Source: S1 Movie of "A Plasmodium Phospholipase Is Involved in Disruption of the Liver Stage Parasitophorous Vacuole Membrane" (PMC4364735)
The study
The authors work on the rodent malaria parasite Plasmodium berghei in liver cells, where it lies inside a vacuole bounded by the parasitophorous vacuole membrane (PVM). They ask what a parasite phospholipase, PbPL, does during the liver stage, comparing wild-type, PbPL-knockout and complemented parasites.

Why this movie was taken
It is the wild-type example in a live-imaging assay of the late liver stage. Human HepG2 hepatoma cells transfected to express GFP (green, host cell; brightness varies between cells) were infected with sporozoites of a wild-type reporter line expressing mCherry (red, parasite). Host GFP does not cross an intact PVM, so where GFP lies relative to the parasite reports the state of that membrane. Left panel: GFP alone; right panel: GFP and mCherry merged. Confocal time-lapse, one frame every 10 min; printed clock runs from 0 to 710 min, with imaging started around 55 h after infection. Scale bar 10 µm.

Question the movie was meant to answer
How do the form of a wild-type parasite and the state of its PVM change, if at all, over these hours, and when?

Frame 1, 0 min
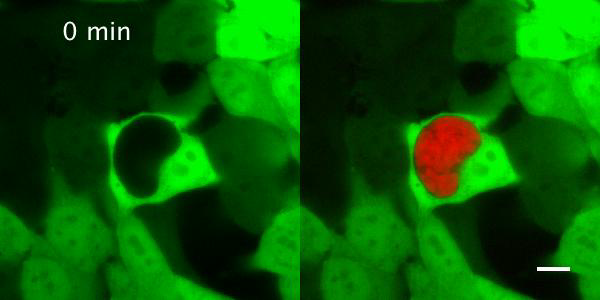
A single *P. berghei* liver-stage parasite fills much of one HepG2 cell, still sealed inside its vacuole. The sporozoite that entered about 55 h ago has grown into a schizont roughly 20 by 25 µm. In liver stages generally, the nucleus divides many times in shared cytoplasm, then the parasite plasma membrane folds inward and partitions it into thousands of merozoites. The PVM, formed at invasion from host plasma membrane and remodelled by the parasite, encloses this growth and must eventually break for merozoites to reach the host cytoplasm, and later the blood. PbPL is a candidate for helping to break it, and this wild-type cell sets the normal sequence and timing.

The PVM is now intact to GFP: host GFP fills the cytoplasm and nucleus, sparing the nucleoli, but stops sharply at the vacuole, whose interior is dark. The mCherry parasite occupies that space almost completely. Its concave side faces the host nucleus, which probably indents it. The mCherry is mottled, perhaps because nuclei or organelles exclude it, and a faint cleft sets off one lobe; no separate merozoites are resolved, so whether partitioning has begun is unclear. The host cell remains spread among its neighbours, with no sign of collapse.

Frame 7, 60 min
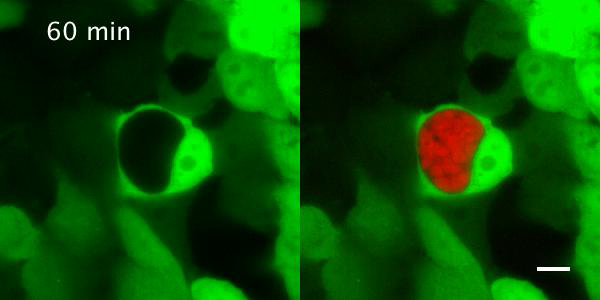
The PVM still holds: host GFP stops sharply at the vacuole edge and none accumulates inside, even though the parasite within is changing form. Dark clefts that were faint at the start become more distinct from about 20 min and now divide the mCherry cytoplasm into coarse lobes. This suggests early partitioning, with the parasite plasma membrane folding inward around groups of nuclei, as in the cytomere stage known from other *P. berghei* liver schizonts (PMC3164640). The clefts contain no detectable GFP, so they are not channels filled with host cytosol; large organelles or a shift in focal plane could also produce some of this pattern. Separate merozoites are still not resolved.

The vacuole's cross-section grows by about a fifth, from roughly 340 to 410 µm², as its indentation beside the host nucleus becomes shallower. The parasite is probably still enlarging, although a change of tilt or shape could contribute in one plane. Meanwhile, the host cell gradually draws in its pointed corners and rounds up, probably through weakened adhesion or altered cortical tension. It retains bright GFP, so its plasma membrane has not grossly failed, and this rounding begins without detectable PVM leakage.

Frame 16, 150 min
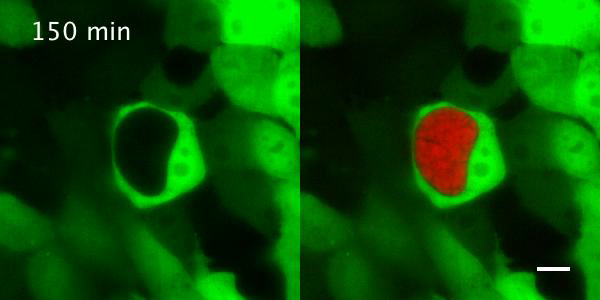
The PVM stays closed for another 90 min while the parasite inside continues to reorganise. Host GFP still ends sharply at the vacuole edge and the interior stays dark, so there is no opening large enough for detectable GFP entry. The vacuole's earlier expansion has nearly stopped: its cross-section peaks around 130–140 min and is back to about 420 µm² by 150 min.

Within it, the coarse mCherry lobes give way to a finer texture crossed by thinner dark lines. This fits the parasite plasma membrane continuing to fold inward and subdivide the shared cytoplasm, although rearranging nuclei and organelles or a focal shift could contribute. Discrete merozoites are still not resolved.

The host cell's rounding proves reversible: its outline is smoothest around 80–100 min, then becomes angular again by 140–150 min. Its cortex and contacts therefore probably remain active, and its bright GFP argues against gross plasma membrane failure. The vacuole also remains indented beside the host nucleus.

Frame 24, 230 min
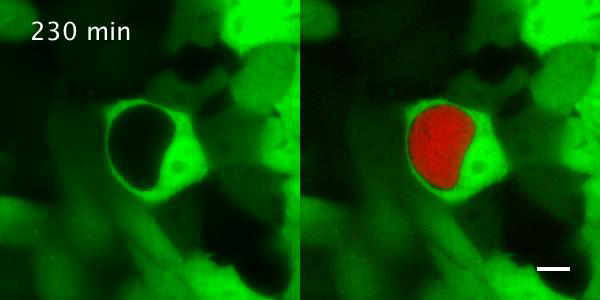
The parasite keeps subdividing its cytoplasm behind a PVM that still excludes host GFP, now almost four hours into imaging. Its coarse mottling and dark lines fade, mostly by about 200 min, leaving a finer, more even mCherry grain with only small dark specks. This fits the parasite plasma membrane partitioning the cytoplasm into units too small to resolve here, although a focal shift could also smooth the texture. Individual merozoites are not distinguishable. The vacuole becomes slightly shorter and rounder in this plane, without clear swelling, and remains indented beside the host nucleus.

The host cell keeps its bright GFP and angular outline, extending a corner from about 190 min, so it still appears attached. A nearby cell without a visible parasite rounds up and shows a GFP-poor band across its middle at 170–180 min, then spreads again by 220–230 min. This is probably mitosis, with chromosomes excluding GFP, though two daughters are not clearly resolved.

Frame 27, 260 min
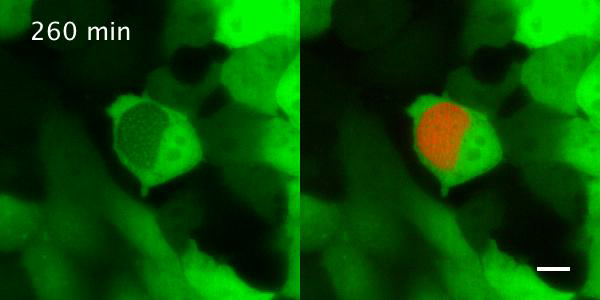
The PVM fails between 250 and 260 min, roughly 59 h after infection. At 250 min host GFP still stops at a dark vacuole, but by 260 min it has entered throughout, as a dim haze with fine, evenly scattered puncta. GFP is probably filling narrow spaces between tightly packed merozoites, which exclude it. This supports the earlier inference of partitioning, and in other work merozoites were complete before the PVM ruptured (PMC3164640), though here single merozoites remain unresolved. mCherry stays in a compact mass, so parasites have not yet dispersed. Entry is already widespread, so the frames cannot distinguish one tear from many pores, or show whether PbPL acts here.

The vacuole did not swell in the hour before the breach; its profile had been level or slightly falling. As GFP enters, the parasite mass loses about a third of its area in this plane and much of its indentation. Its mCherry does not brighten, as simple compaction would predict, so the mass has more likely become taller with the rounding cell, though lost vacuole fluid or tension could contribute. The host cell contracts too, opening a gap beside a neighbour and leaving a thin projection, probably a retraction fibre. Its GFP dims, consistent with dilution into the vacuole, though some leakage is possible; enough remains to argue against complete plasma membrane rupture.

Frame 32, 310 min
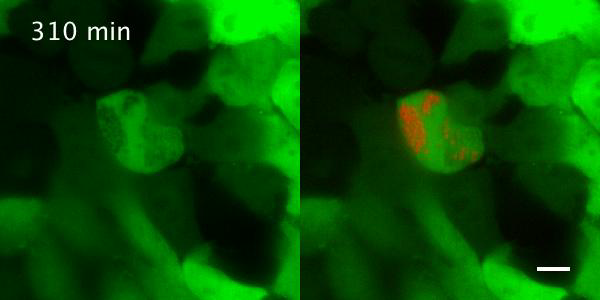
The broken PVM now stops confining the parasites, and they mix with the host cytoplasm within about 20 min of GFP entry. At 270 min mCherry spills past the former vacuole edge on several sides of a still-packed core. By 280 min it is scattered through the cell and around the host nucleus, so the barrier has opened far beyond GFP-sized pores. Around the core, many mCherry-positive bodies about 1–2 µm across exclude GFP, the size of single merozoites or small groups, which strongly supports earlier partitioning into membrane-bound merozoites. Fine image blocking prevents counting them.

The clusters keep rearranging; by 310 min a GFP-rich band separates a large group from smaller ones. This could reflect cytoplasmic flow, cell deformation or changing focus, rather than active motility.

The host nucleus loses visible nucleoli at 280 min and is indistinct by 300 min, through breakdown or displacement from focus. The cell draws in its projections and becomes smooth and curved around a neighbour, probably losing adhesion. Its GFP is dimmer but still retained with the parasites, so its plasma membrane remains closed enough to hold them: merozoites have left the vacuole, but not the cell.

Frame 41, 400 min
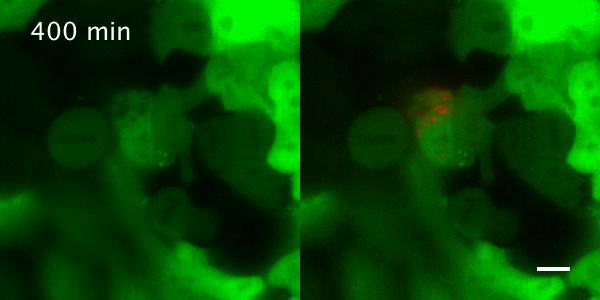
The freed parasites stay inside a host cell that is slowly failing rather than bursting. Between 310 and 340 min, mCherry patches break into coarser clumps threaded with GFP; by 400 min only a few remain near one end of the cell. Blurred mCherry there suggests that some parasites have moved out of the focal plane, so the smaller signal does not show that they died or exited. GFP-poor holes, some without matching mCherry, could be host vacuoles, swollen organelles or out-of-focus parasites.

The host's two lobes merge into one rounded body by about 360 min, probably as adhesion and cortical support weaken. In other infected cells the cortical actin comes away from the host membrane after PVM rupture, and the cell rounds up and detaches (PMC5388802). Its GFP dims and its edge becomes less distinct, consistent with slow leakage, protein breakdown or defocus. Small puncta appear at its margin from about 350–360 min and are brightest around 380–400 min; they may be small blebs or aggregates.

Two neighbours round up with GFP-poor central bands, probably mitotic chromosomes; one is two-lobed by 400 min, consistent with division. This argues against general imaging damage as the cause of the infected cell's decline.

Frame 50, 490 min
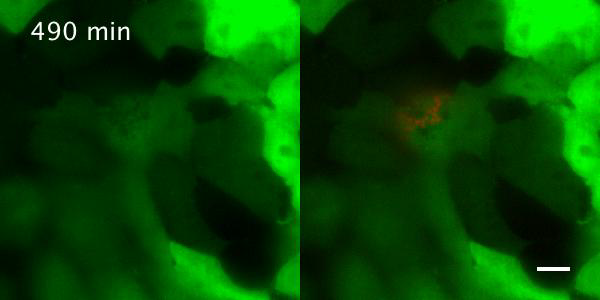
The infected host cell keeps fading, yet the freed parasites stay together within it. Its GFP declines until about 450–460 min and changes little afterwards. Its outline becomes hard to follow against overlapping neighbours, but a finely pitted patch roughly 20 µm wide, brightest at one end, stays distinguishable. Slow leakage or protein breakdown could explain the fading, as could the rounded cell lifting out of the focal plane while neighbours spread around or beneath it. Other cells keep bright GFP, which argues against general bleaching.

mCherry persists as a shifting cluster, split in two at 430 min and rejoined by 440 min, with blurred signal around it; some of it sharpens briefly into discrete spots at 470–480 min. These parasites therefore retain their own protein while host GFP falls, but the frames show neither their viability nor any budding merosome or dispersal into neighbours.

The adjacent mitotic cell pinches at 420 min and forms two daughters by 430 min, which then spread. The lower pair also spreads, confirming division and continued health around the failing host.

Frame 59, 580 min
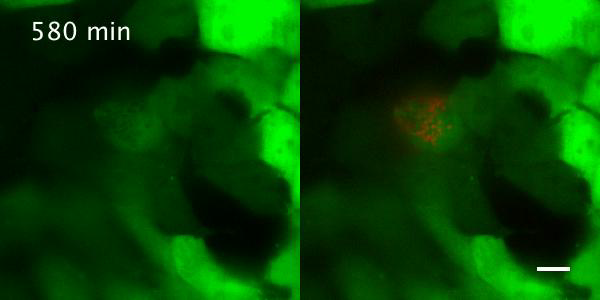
The freed parasites remain together inside what looks like a small, rounded host remnant, more than five hours after the PVM failed. From about 510 min, mCherry more often resolves from an irregular streak into many discrete puncta, roughly 1–2 µm across, which keep changing arrangement until 580 min. That is about the size expected of single merozoites or small groups, so the parasites persist as separate bodies. Sharp and blurred frames alternate, so focus governs how many puncta are seen. Passive flow could explain the rearrangement as well as motility could.

Dim, pitted GFP lies between and beside these puncta, in a bounded patch still about 20 µm wide at 580 min. Many of the pits coincide with mCherry, so parasites that exclude GFP account for at least part of the pitting. The densest part of the GFP hardly fades over this period, which suggests that some host cytosol is still held around the parasites, probably by a host-derived membrane. Freshly detached infected cells are known to keep such a membrane intact (PMC3164640). This could be a detached cell or merosome-like body, but no budding or escape is visible.

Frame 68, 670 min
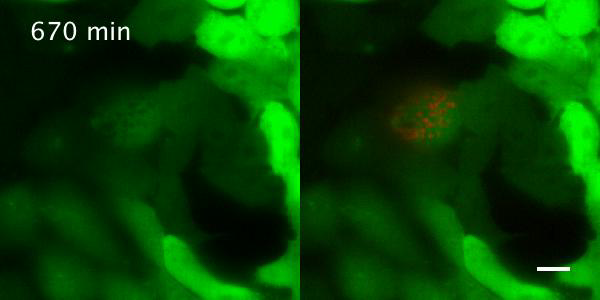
The freed merozoites, or small groups of them, stay enclosed in the host remnant, now almost seven hours after the PVM failed. Their mCherry puncta change arrangement in nearly every frame, gathering into an arc along one side at 660 min and spreading again by 670 min, yet the cluster stays confined to about the same 20 µm region. The contents are therefore loose enough to mix but do not disperse, which fits a fluid interior held by a surviving host-derived membrane. Flow, slight rolling of the body or focus shifts could all move the puncta, so active motility is not shown.

Host GFP remains dim and pitted around the puncta, with no clear further loss, so the earlier fading has largely levelled off. A small GFP-positive body appears in the nearby gap between 610 and 640 min, but it carries no visible mCherry and so is not evidence of a parasite-filled merosome. Brightly expressing neighbours change shape, and some look rounded by 660 min, perhaps for division.

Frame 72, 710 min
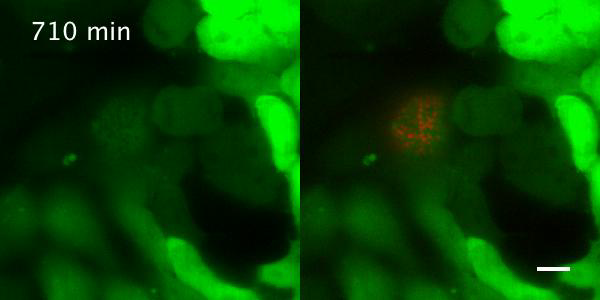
The merozoites, or small groups of them, end the movie still held together in a host-derived remnant, about 7.5 hours after the PVM failed. At 680–690 min their mCherry puncta gather toward one side, leaving a GFP-positive region almost free of parasites, then spread through a rounder body by 700–710 min. Host cytosol and parasites thus still share a loose, bounded interior, although rolling or focus shifts could also produce this redistribution. The remnant's GFP falls by about a fifth from 670 min, just as the neighbouring cell pulls away, so lost overlap may explain part of the drop. No merozoites visibly escape and no merosome buds off. That absence is not surprising: in other cultures no merosomes were found unless the infected cells were exposed to shear (PMC5388802).

The adjacent uninfected HepG2 cell rounds up at 680 min, shows a faint GFP-poor band at 690–700 min and elongates into two lobes by 710 min, consistent with division. Healthy neighbours therefore keep cycling beside the remnant. A small paired GFP-positive body nearby lacks mCherry and is probably debris or vesicles.

In this wild-type cell, then, the PVM became permeable to GFP within one frame interval and stopped confining the parasites over the next 20 min, but release from the host cell was not seen.

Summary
A *P. berghei* schizont grows inside a PVM that separates it from host cytosol, divides into merozoites, then must break that membrane before leaving the hepatocyte. From 0 to 250 min the PVM excluded host GFP. The vacuole's cross-section grew by about a fifth in the first hour, then levelled off. Inside it, mCherry went from coarse lobes (about 20–60 min) to a fine, even grain by 200–230 min, consistent with the parasite plasma membrane partitioning the cytoplasm. Between 250 and 260 min, about 59 h after infection, GFP entered throughout the vacuole while the parasite mass and host cell contracted in this plane. Parasites spilled past the old boundary at 270 min and were scattered through the host cytoplasm by 280 min, where GFP-excluding, mCherry-positive bodies 1–2 µm across first appeared. The host cell then rounded up and lost most of its GFP signal by about 460 min, through leakage, protein breakdown or defocus, after which the loss largely levelled off. From about 510 min discrete mCherry puncta, single merozoites or small groups, kept rearranging inside a dim, GFP-containing remnant until 710 min. No merosome budding or escape was seen.

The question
The movie answers the PVM question clearly for this cell. The PVM is intact to GFP through 250 min (0 and 230 min frames show the dark vacuole), permeable by 260 min, and no longer confining parasites by 270–280 min; the 310 min frame shows mCherry clusters amid host GFP. The change in parasite form is answered partly: a compact schizont becomes dispersed merozoite-sized bodies (from 270–280 min, again clear at 580 and 710 min), but the moment partitioning finishes is not resolved. Ten-minute sampling cannot separate pores from tearing. One wild-type cell gives neither typical timing nor PbPL's role. The study's companion movies point the same way, with the knockout vacuole still dark at 710 min and the complemented one GFP-permeable at 300 min, but each again follows one parasite.

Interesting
1. The PVM became GFP-permeable at 260 min, before parasites dispersed at 270–280 min. The complemented parasite shows the same order: still compact when GFP has entered at 300 min, dispersing from 310 min. Permeabilisation and disassembly may be separate steps, or packed merozoites may simply disperse slowly. Confidence is moderate. Faster imaging with a labelled PVM protein and differently sized cytosolic tracers would test this.

2. The vacuole did not visibly swell in the hour before rupture, and the parasite mass and host cell contracted as GFP entered. This gives no support to osmotic bursting, but does not establish enzymatic weakening. The contraction alone is not diagnostic: a knockout host cell also rounded up, with its parasite profile roughly halved, yet the vacuole was dark again after it respread. Confidence is low to moderate from one plane. Volumetric imaging, osmotic shifts and actomyosin inhibitors could test whether contraction causes or follows rupture.

3. The host nucleus lost visible nucleoli at 280 min and was indistinct by 300 min, yet a remnant held the parasites for about 7.5 h after rupture. PVM failure may trigger host death without prompt lysis, matching other work in which infected hepatocytes die with condensed nuclei but an intact outer membrane (PMC5388802). In culture, merosomes were found only after shear (PMC5388802), so containment here need not mean failed egress. Confidence is moderate for containment, low for nuclear breakdown. DNA, plasma membrane and permeability dyes, imaged in z-stacks with and without flow, would test this.

